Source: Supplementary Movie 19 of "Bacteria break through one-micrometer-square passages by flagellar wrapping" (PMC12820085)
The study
The authors compare how insect-gut symbionts and related bacteria with polar flagella use their filaments in open liquid and in channels about 1 µm wide. They also test the role of the hook, the short structure joining the flagellar motor to the filament, by swapping its protein, FlgE, between Caballeronia insecticola and Burkholderia anthina.

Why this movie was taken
It belongs to the hook-swap experiment. According to the text, the strain is B. anthina with its own flgE deleted and C. insecticola flgE supplied on a plasmid. Cells in this study were stained with an amine-reactive fluorescent dye, which labels both cell body and flagellar filaments; brightness is dye signal, not a reporter of activity. Single greyscale fluorescence panel with a printed clock, 0.000 to 1.745 s, about 5 ms per frame. No scale bar is visible in the frames seen. The full caption was not available, so the medium and whether cells are in an open chamber or a channel are uncertain.

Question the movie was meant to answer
How do the cell body and flagellar filaments of this hook-swapped strain behave, and how are the filaments arranged relative to the body over time?

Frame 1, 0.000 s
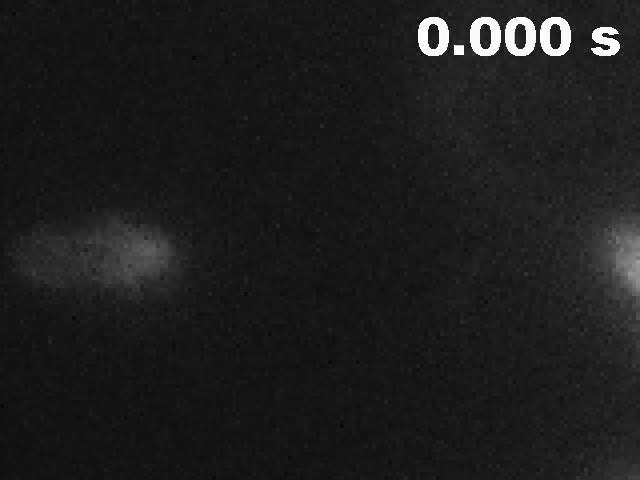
The system is a *Burkholderia anthina* cell driven by a tuft of helical filaments at its pole. Each filament is turned by an ion-powered rotary motor through the hook, a short FlgE tube that acts as a universal joint. In polar flagellates generally, the tuft trails and pushes the body in one rotation sense. After a motor reversal it can pull from the front or, if the base buckles, fold back and wrap around the body like a screw thread, as known for *C. insecticola*. In models of tufted cells, a stiffer hook raises the motor torque needed for that buckling (PMC9021275), so giving this cell *C. insecticola* FlgE probes whether the joint alone can change how the filaments sit on the body.

At this instant the filament state cannot be assigned. One cell shows as an elongated dye-labelled form, stronger at one end and fainter at the other. The faint part could be a filament bundle, a tilted body leaving focus, or a second cell. Another labelled cell is only partly in view at the opposite edge, with no filaments resolved in the space between them. A single frame gives no swimming direction or rotation, and wrapping would have to show as helical filament signal running along the body.

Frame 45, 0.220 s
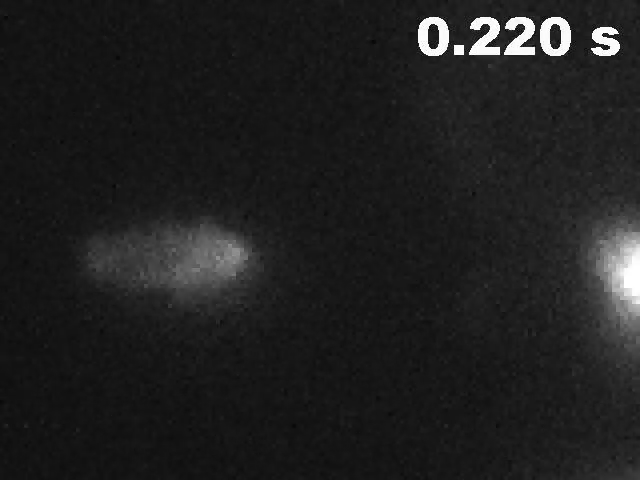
The cell is swimming along its long axis with its more strongly labelled end leading, covering 0.44 body lengths in 0.22 s, about two lengths per second. While it does so, crests of dye run rearward along both flanks, from behind the leading pole to just past mid-body. They pass mid-body on one flank near 0.035, 0.110 and 0.170 s and on the other near 0.085, 0.135 and 0.205 s, so the sides alternate at about 14 crests per second each. A turning helix lying around the body would do this; a fixed body shape or a change of focus would not. The filaments are therefore most likely folded back from the leading pole and turning like a screw thread, as seen in wrapped *Pseudomonas putida* (PMC5711944), although no continuous strand or filament base is resolved.

The leading end also tilts about 13 degrees to one side by 0.08 s, swings about 16 degrees to the other by 0.185 s, then levels, as expected if the body counter-rotates against its filaments. The bright and faint parts advance and tilt together at nearly constant length, so they are most likely one body. No tuft is seen behind the rear pole, but little space there is in view yet.

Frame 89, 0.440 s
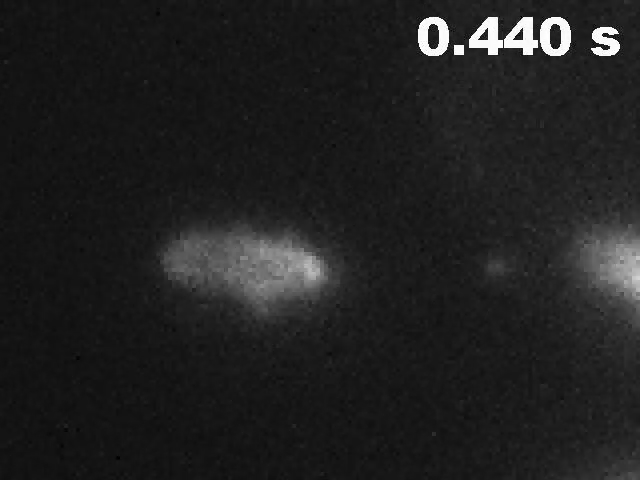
The cell keeps swimming at about two body lengths per second, same end leading, so propulsion continued with no visible reversal or pause. Its leading end tilts one way by 0.295 s, about 20 degrees the other by 0.395 s, and is levelling by 0.440 s. The two deep tilts to this side, at 0.185 and 0.395 s, are 0.21 s apart, consistent with a regular slow swing of the body.

The rear half brightens until dye is nearly even along the body around 0.33–0.40 s, supporting one body whose rear came closer to focus.

The filament crests keep running rearward. One flank shows them at mid-body near 0.240, 0.315 and 0.380 s and the other near 0.270, 0.355 and 0.415 s, still alternating. Neighbouring crests on one flank lie about 0.4 body lengths apart, so the pattern moves back along the body at roughly five to six lengths per second, faster than the cell swims forward. That excess is what a screw slipping in fluid should show. Crests fade behind mid-body, so the wrapped filaments appear to cover mainly the front and middle of the cell.

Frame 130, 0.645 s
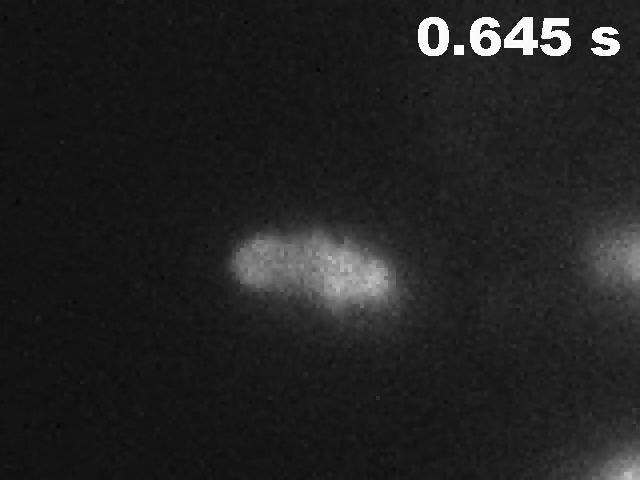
The cell keeps converting motor rotation into steady forward thrust: it advances about 0.4 body lengths in 0.205 s, still about two lengths per second, with the same end leading. The slow swing continues: the leading end passes level, peaks on one side near 0.51 s and reaches the other extreme near 0.63 s, about 0.24 s after its previous extreme there. A smaller waggle rides on it, including a brief return near 0.575 s, at about the pace of the flank crests. The turning bundle thus probably shakes the body once per turn while the body itself swings more slowly.

Crests of dye still travel rearward on alternating flanks, passing mid-body near 0.450, 0.525 and 0.600 s on one and 0.490 and 0.570 s on the other, while the rear third stays smooth. That is filament moving over the surface, and the waist at 0.645 s is more likely outlined by such crests than a division constriction. With seven to eight turns now seen at a nearly constant 0.07 s spacing, filaments wrapped around the front and middle of the body are well supported, though their strand is still not traced continuously.

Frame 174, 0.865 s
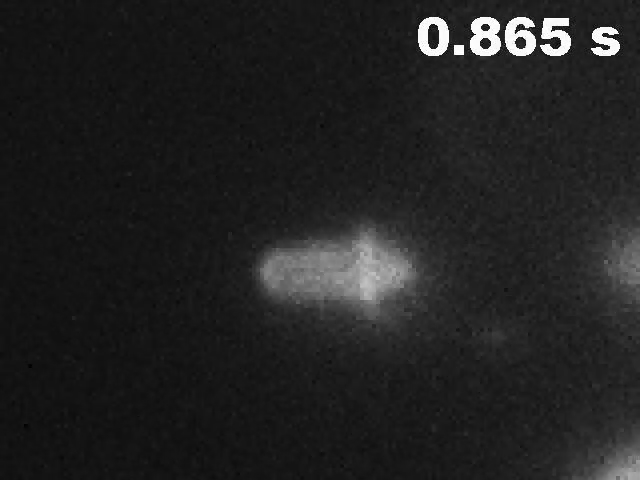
The cell loses most of its speed as its filament pattern changes. It swims on until about 0.67 s, then slows to roughly 0.3–0.5 lengths per second until about 0.78 s, gaining only 0.14 body lengths over the interval without reversing. Its projected length stays the same through 0.70–0.84 s, so tilting out of the plane does not explain this.

The rearward train of crests breaks off with the speed: the last ones pass mid-body by about 0.70 s. After that, dye-labelled projections stay on the front third, as at 0.720 and 0.790 s, where they stand out further from the body and shift back and forth instead of running rearward. The wrapped filaments have probably loosened or drawn up toward the leading pole, leaving the middle of the body bare and gripping the fluid less well. A brief motor slowdown could cause that, but motor speed is not seen directly.

At about 0.865 s a bright band crosses the body there and extends past both edges, as one turn of a filament bundle around the cell would. The body keeps swinging, about 12 degrees to one side near 0.79 s, so rotation continues.

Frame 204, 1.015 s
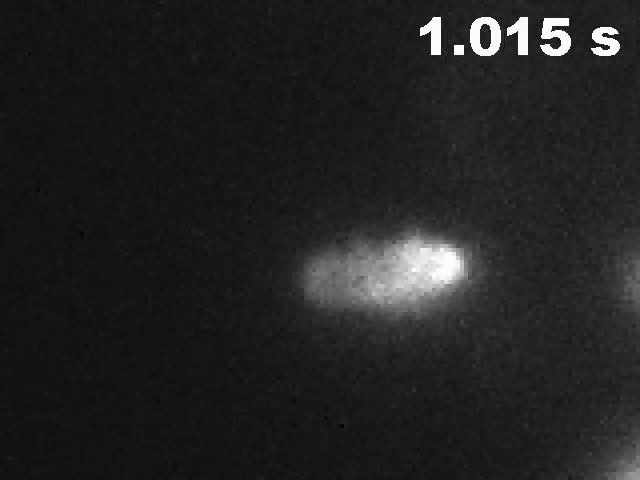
The cell has regained its thrust: it advances about 0.3 body lengths in 0.15 s, again close to two lengths per second, with the same end leading and no reversal of swimming. Recovery starts near 0.87 s, while the crests are still confined to the front third, so a short coil near the leading pole seems able to drive the cell. From about 0.95 s the crests again run rearward past mid-body, and the longer wrap appears to be restored.

The bright cross-band of about 0.865 s returns near 0.935 s, one crest interval later, and by 0.965 s it survives as shoulders on both flanks. A filament turn passing around the body once per rotation explains this timing, which defocus would not.

The leading pole swings from about 12 degrees on one side near 0.975 s to the other side by 1.015 s. Meanwhile the front brightens as the rear dims, as it did near 0.25, 0.52 and 0.75 s. This exchange, recurring with the swing about every quarter second, suggests that the body also pitches in depth, so its axis probably traces a cone. Filament around the front may add to the dye there.

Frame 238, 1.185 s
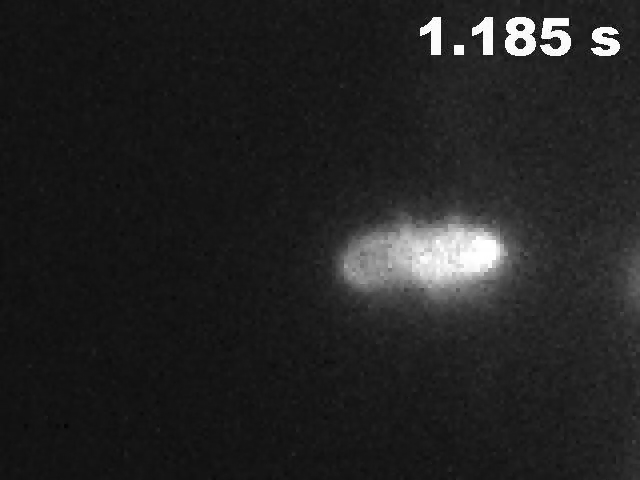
The cell keeps swimming with the same pole in front, but more slowly: it gains about 0.2 body lengths in 0.17 s, at only 0.5 lengths per second from 1.045 to 1.100 s before moving on. The body leans to one side, most strongly near 1.11 s, and from about 1.05 s its path also bends that way.

Paired crests show the helix best here. Two bumps about a third of a body length apart lie on one flank at 1.100 s, a similar pair on the opposite flank at 1.130 s, and a pair on the first flank again at 1.185 s. They belong to a train that runs rearward on alternating flanks, now at about 12 crests per second, slightly slower than the 14 or so seen at the start. A wrapped bundle turning a little more slowly would do this, and fits the lower swimming speed. The strand between crests is unresolved and its handedness cannot be read. The rearmost crests lie behind mid-body, so the wrap again covers roughly the front two thirds.

The leading pole keeps a bright cap at 1.130 s even though the rear has sharpened, so clustered filament bases may contribute.

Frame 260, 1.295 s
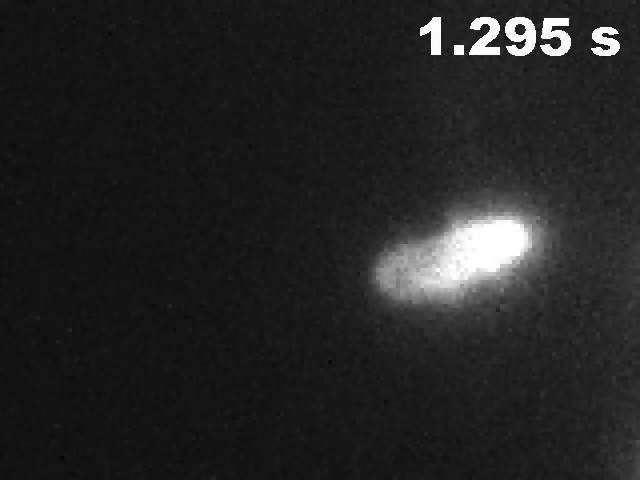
The cell keeps swimming with the same pole leading, gaining about 0.2 body lengths in 0.11 s, about two lengths per second, now without an obvious stall. The leading end dips slightly at 1.205 s, swings to the opposite side by 1.240 s, and stays there through 1.295 s, nearing 20 degrees. The rise follows the quarter-second swing seen from the start, but its centre has shifted to this side and the path has bent the same way, so the cell is also turning gently.

The filament train continues. Crests pass mid-body near 1.225 s on one flank and 1.270 s on the other, still moving rearward and alternating, so the wrapped bundle keeps turning while the cell is back at full speed. No tuft trails from the rear pole.

From 1.240 s dye signal saturates nearly the whole front half while the rear stays relatively dim. The body's swing in depth contributes, since the front has brightened at this point in earlier swings too. The cell is also entering a brighter part of the field, because the middle and rear become similarly bright on reaching the same places. This brightening therefore says little about filament bases.

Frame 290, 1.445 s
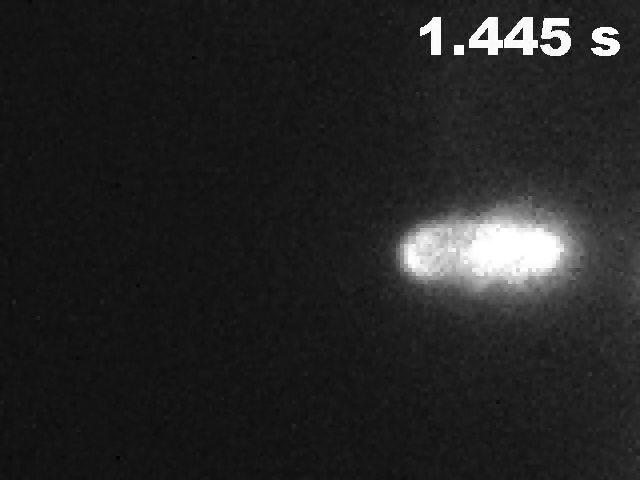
The cell completes another swing of its body axis. Its tilt deepens to nearly 30 degrees near 1.335 s, then relaxes until it is nearly level at 1.445 s. The full sweep is no wider than the early ones; it reaches further because it is now centred on the cell's new heading, so a gentle turn and the regular swing together explain it. Unbalanced side forces from an off-axis filament bundle could drive the swing. Forward progress is uneven: the cell hardly advances until 1.320 s, then moves on with the same pole leading, gaining just under 0.2 body lengths over the interval.

The wrapped filaments keep turning. Just behind mid-body, crests appear on one flank near 1.340 and 1.410 s and on the other near 1.370 and 1.445 s, alternating and running rearward as before. The small projections at 1.420 and 1.445 s, first on one flank of the front half and then on the other near mid-body, are part of this train.

The rear pole brightens by 1.395–1.445 s as it swings toward focus and reaches the brighter field. The front is saturated and cannot be seen to dim in exchange, so its glare is not evidence for extra filament. No trailing tuft is resolved.

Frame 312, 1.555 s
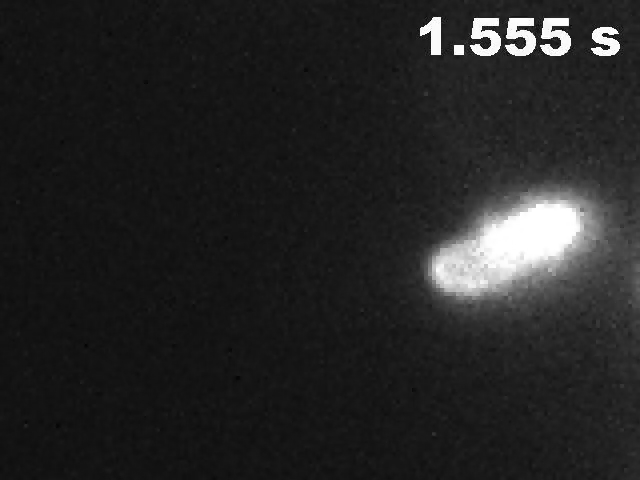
The cell swings its body axis again while still being driven forward with the same pole leading. From nearly level it tilts about 20 degrees, mostly by 1.500 s, and holds that tilt to 1.555 s, toward the same side as in the last swing. The front rises as the rear pole drops, so the body pivots about its middle while the centre moves on along its recently bent path. This is the regular quarter-second swing about the new heading. Such free swinging also suggests an open chamber rather than a close-fitting channel. The centre slows to about one length per second from 1.465 to 1.500 s, then advances at about 1.7.

At 1.465 s, dye projections lie on opposite flanks, one near mid-body and one about a quarter length nearer the front. This half-turn stagger matches the earlier crest spacing, as a wrapped helix should. Behind mid-body, crests then show near 1.485 s on one flank and 1.525 s on the other, so the bundle is still turning at about 13 crests per second, and they still run rearward. Glare increasingly hides the front part of the wrap. No trailing tuft is resolved, so wrapping remains by far the better explanation, although its strand is not traced.

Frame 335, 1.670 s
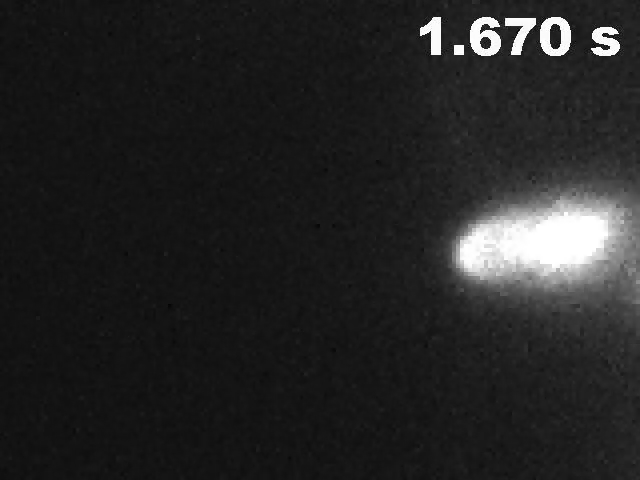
The cell finishes another swing while its filaments keep driving it forward with the same pole leading. Its tilt deepens to nearly 30 degrees near 1.575 s, then relaxes to under 10 degrees by 1.670 s. The two deepest tilts, near 1.335 and 1.575 s, are 0.24 s apart, the same interval that has separated the swings since the start. The slow swing is therefore a steady rhythm of about four per second, with the faster waggle at the crest rate riding on it. Thrust stays uneven: the cell slows from 1.575 to 1.595 s, then moves on at about two lengths per second, gaining about 0.2 body lengths overall.

Crests still alternate between the flanks behind mid-body, near 1.560 and 1.635 s on one and 1.600 s on the other. At 1.630–1.650 s a strong streak runs along one flank behind mid-body, with a bulge on the opposite flank farther forward. A filament bundle crossing the body obliquely would produce this stagger, and it comes at the expected point in the train. Glare hides any strand joining the two, and no trailing tuft is resolved.

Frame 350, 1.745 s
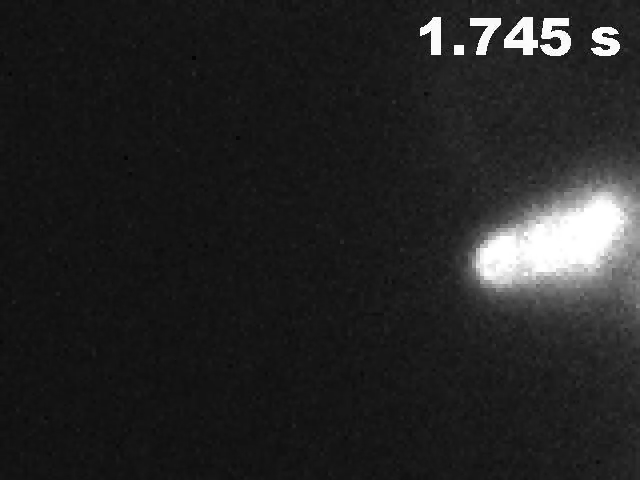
The cell starts another swing while its filaments still drive it forward with the same pole leading. The body is nearly level by 1.695 s, then tilts from about 1.710 s to roughly 25 degrees at 1.745 s, toward the same side as the two swings before it. This is the swing that has recurred about every quarter second throughout. The cell gains about 0.1 lengths.

At 1.710 s two small crests sit on one flank, with a fainter bump farther forward on the opposite flank. One crest near mid-body persists to 1.730 s. Behind mid-body the flanks again alternate, near 1.675 and 1.715 s, so the bundle keeps turning, although glare hides its connecting strands.

Over the whole movie, the cell swims without reversal while crests of filament dye run rearward on alternating flanks, about 14 per second on each side early and 13 later, interrupted only around 0.70–0.95 s. No tuft trails behind. A turning bundle wrapped around the front and middle of the body explains all of this, so wrapping is strongly supported even though no strand or base is traced. This cell alone cannot show that the swapped hook caused it.

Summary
A *B. anthina* cell, supplied with *C. insecticola* FlgE in its hooks, swims forward with one pole leading throughout, driven by filaments that turn around its body like a screw thread. Crests of dye run rearward on alternating flanks, from behind the leading pole to just past mid-body, about 14 per second on each side early and 13 later. Crests on one flank lie about 0.4 body lengths apart, so the pattern moves back at roughly five to six lengths per second.

The cell advances about 2.7 body lengths in 1.745 s: about two lengths per second until 0.67 s, only about 0.3–0.5 at around 0.67–0.78 s, then about 1.6 on average from 0.87 s. No reversal is seen. From about 0.70 to 0.95 s the rearward train stops and the projections stay on the front third.

The body swings about every quarter second throughout, by 20–35 degrees in all, with a small waggle at the crest rate. After about 1.05 s its heading bends by roughly 15 degrees. Brightness rises with position in the field, and front and rear also trade brightness in time with the swing, so the body probably pitches in depth too.

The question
Largely answered for this cell. The body swims forward, swinging regularly. The filaments are very probably wrapped around its front two thirds, because crests travel rearward and alternate between flanks, a band crosses the body near 0.865 and 0.935 s, and paired crests switch sides at 1.100, 1.130 and 1.185 s. A trailing tuft as bright, relative to the body, as the free tuft of a native-hook *B. anthina* cell in a companion movie would have been detected, and none is. That native cell also shows no comparable train of crests on its flanks. No continuous strand, filament base or wrapping event is visible, handedness cannot be read, and saturation after about 1.24 s hides detail. The contrast fits an effect of the swapped hook, but single cells cannot establish it.

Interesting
First, the slowdown coincides with loss of the crests from mid-body. The outer part of the wrap may loosen or draw forward, and so lose thrust, or a motor slowdown may cause both. I am fairly sure of the coincidence but not the cause, and thrust recovers near 0.87 s, before the long train returns. Recording many such pauses with brighter filament label would separate these.

Second, the body has two rhythms, about 4 and 13–14 per second. The faster matches the crests and is probably the turning bundle shaking the body. The slower may be body counter-rotation or precession on a cone. Confidence is moderate; a mark on the cell surface would show body roll directly.

Third, crests end about two thirds of the way back, near the dim zone seen at 0.645 and 1.445 s. This may mark the filament tips, or an early division constriction may share the place. Confidence is low to moderate; separate membrane and filament labels would distinguish them.

